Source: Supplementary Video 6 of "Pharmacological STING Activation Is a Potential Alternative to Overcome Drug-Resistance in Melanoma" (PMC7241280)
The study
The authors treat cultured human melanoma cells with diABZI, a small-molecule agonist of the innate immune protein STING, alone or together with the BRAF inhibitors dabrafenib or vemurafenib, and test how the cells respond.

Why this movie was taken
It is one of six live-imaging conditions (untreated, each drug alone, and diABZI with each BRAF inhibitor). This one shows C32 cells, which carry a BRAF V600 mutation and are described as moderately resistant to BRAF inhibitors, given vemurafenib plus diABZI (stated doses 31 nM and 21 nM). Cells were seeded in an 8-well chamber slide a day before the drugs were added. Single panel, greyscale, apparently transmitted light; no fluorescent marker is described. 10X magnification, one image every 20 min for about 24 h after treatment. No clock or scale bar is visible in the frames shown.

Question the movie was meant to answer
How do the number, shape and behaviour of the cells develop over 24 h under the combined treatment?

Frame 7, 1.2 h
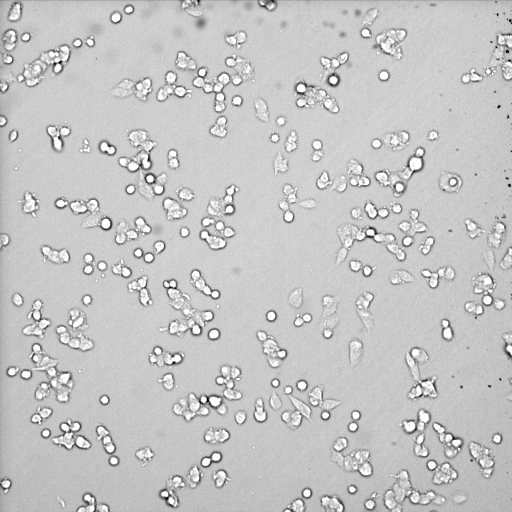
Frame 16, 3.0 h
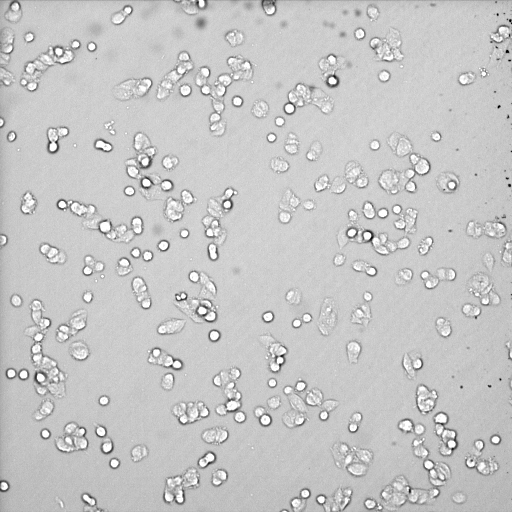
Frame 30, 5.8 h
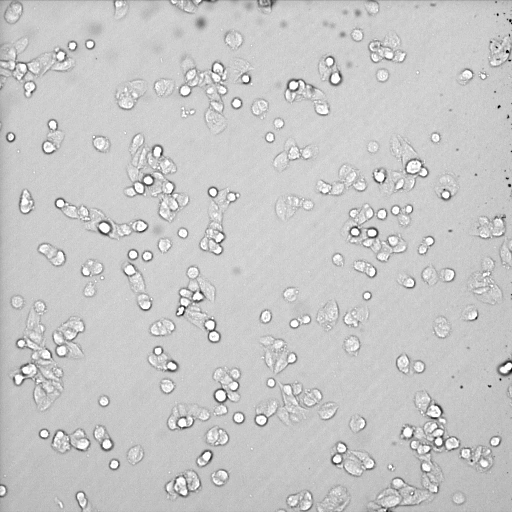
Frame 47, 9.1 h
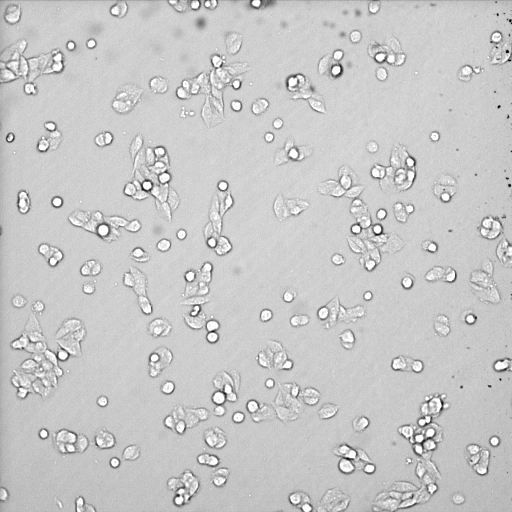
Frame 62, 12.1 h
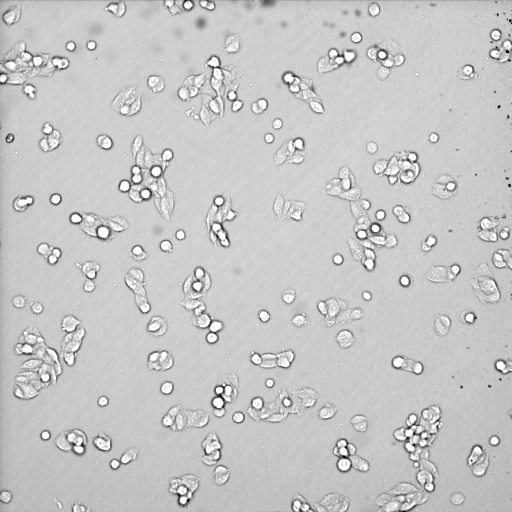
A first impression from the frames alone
Long-lived dark paired bodies disappear as the cell cradling them closes from a crescent into a round body: possible engulfment of a dying neighbour. Seen: a dark, two-lobed body is present from about 1.2 h and rides on this islet for roughly 10 h. From about 8.7 h a cell curves round it as a crescent. The body is still distinct at 11.5 h. By 12.1-12.9 h it is no longer distinct and a compact round cell lies where the crescent was. The notes record the crescent carrying the bodies but do not explain their loss. Established: non-professional phagocytes can clear apoptotic neighbours, and engulfed DNA can feed cytosolic DNA sensing in some cells. Inference: the crescent may be a phagocytic cup. If so, some deaths would be hidden and 'no mass lysis' would undercount them. Detachment, or movement out of the focal plane, fits as well.

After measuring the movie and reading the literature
Dead cell fragment slides off, is not eaten
A small, probably dead two-lobed cell remnant that seemed to vanish into a curved neighbouring cell in fact slipped off it, lost its dark outline and stayed visible beside that cell for about nine more hours.

What cannot be tested here comes first: the movie has one focal plane and no dye, so uptake of a small piece, the death of the body and the cause of its fading stay open. I also have no reliable census of uptake; two automatic searches failed on the known target. The verdict concerns one event.

The first reader saw a dark paired body ride on an islet for ten hours, a cell curve under it, and then a round cell with no body. The reader named the deciding test: step through every frame from 11 to 13 h.

The file holds 72 distinct exposures among 122 frames. The first half of the description holds. The two-lobed body, probably a shrunken dead cell, is there in all 32 distinct exposures from about 1 to 11.5 h, and the lower cell is a crescent beneath it at about 8-10 h.

The second half does not. From 10.3 h the body moves off and back onto the lower cell. Between frames 59 and 61 that cell rounds up; at frame 61 both lobes lie outside it, without their dark rim. A pale remnant is then seen outside the cell in 30 of 30 distinct exposures to about 21.3 h, first above and then beside it, until the islet covers it.

Dark pixels around the body fall from 24-40 to 9-10 at frame 61 while a neighbouring sphere keeps its rim, so the whole image did not change focus. The cell re-spreads as a spindle whose interior contrast is 16-25, against 54-67 where the body lay over it.

Some measurements are less favourable. One lobe is unclear in three exposures. The bright area holds through frame 66 but then falls from 55 to 27 by frame 73. Interior contrast is indecisive while the cell is round. These leave about 6% for partial uptake and 2% for complete uptake.

In one untreated movie a small dark body is carried about, stays outside while its neighbour divides, and loses its rim. That is 1 of 5 other movies, enough to show that the sequence does not require drug.

The paper uses the movies for cell counts; its Fig. 4 and Fig. S3 do not show this event. Melanoma lines can take up dead neighbours, shown with two-colour labels (PMC10453162), so the idea was reasonable. This event is not an example, and it gives no support to hidden deaths by engulfment. A nearby pair with one body inside or over another was not examined, so I do not claim that uptake never occurs in this movie.

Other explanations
1. Complete engulfment: about 2%. For: crescent, then a round cell with an inner ring at f62-f74. Against: both lobes outside at f61, remnant outside in 30 of 30 exposures. The ring is central like a nucleus (inference).
2. Uptake of a small part: about 6%. For: one lobe unclear in three exposures; bright area falls from 55 at f66 to 27 at f73. Against: two lobes again at f71; re-spread interior SD 16-25 against 54-67 for the body over a cell. Not excluded.
3. The body floats off and the later remnant is another object: about 5%, within the 92% because the body would still be outside. Against: no gap in the series, no other source seen.
4. General focus or exposure change: under 2%; neighbouring sphere unchanged. Local height change fits the preferred explanation.
5. The body itself becomes the later sphere: under 1%; both are visible at once at f61.

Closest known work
PMC10453162 (opened in passages): twelve primary melanoma cell lines all took up heat-killed melanoma cells in 5 h assays, at widely varying rates. Same: melanoma cells beside dead neighbours, with a crescent-shaped host nucleus as criterion. Differs: two-colour proof, added heat-killed cells, no mention of C32 in the passages returned; our one event shows no uptake of the body as a whole. Nothing is left as new.
Abstracts only: PMC6695441, uptake of dead cells by 21 normal lines; PMC5505699, entosis driven by mitosis; PMC10820749, glial cups round dying cells that often hand them over.

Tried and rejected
Two automatic searches for small dark bodies in six movies failed: the first found almost nothing outside the main movie, where contrast differs; the second returned live and dividing spheres and did not list the known target among its printed tracks. Neither is evidence. A Video 2 track mixed live or dividing cells. Bright-component counting merges with neighbouring cells and was not used. A nearby pair at about (157,327) shows a bright oval body inside or on top of its flat partner from f45; it was not investigated, so I do not claim that uptake is absent from the movie. Searches on STING with engulfed DNA and C32 cannibalism found nothing matching.

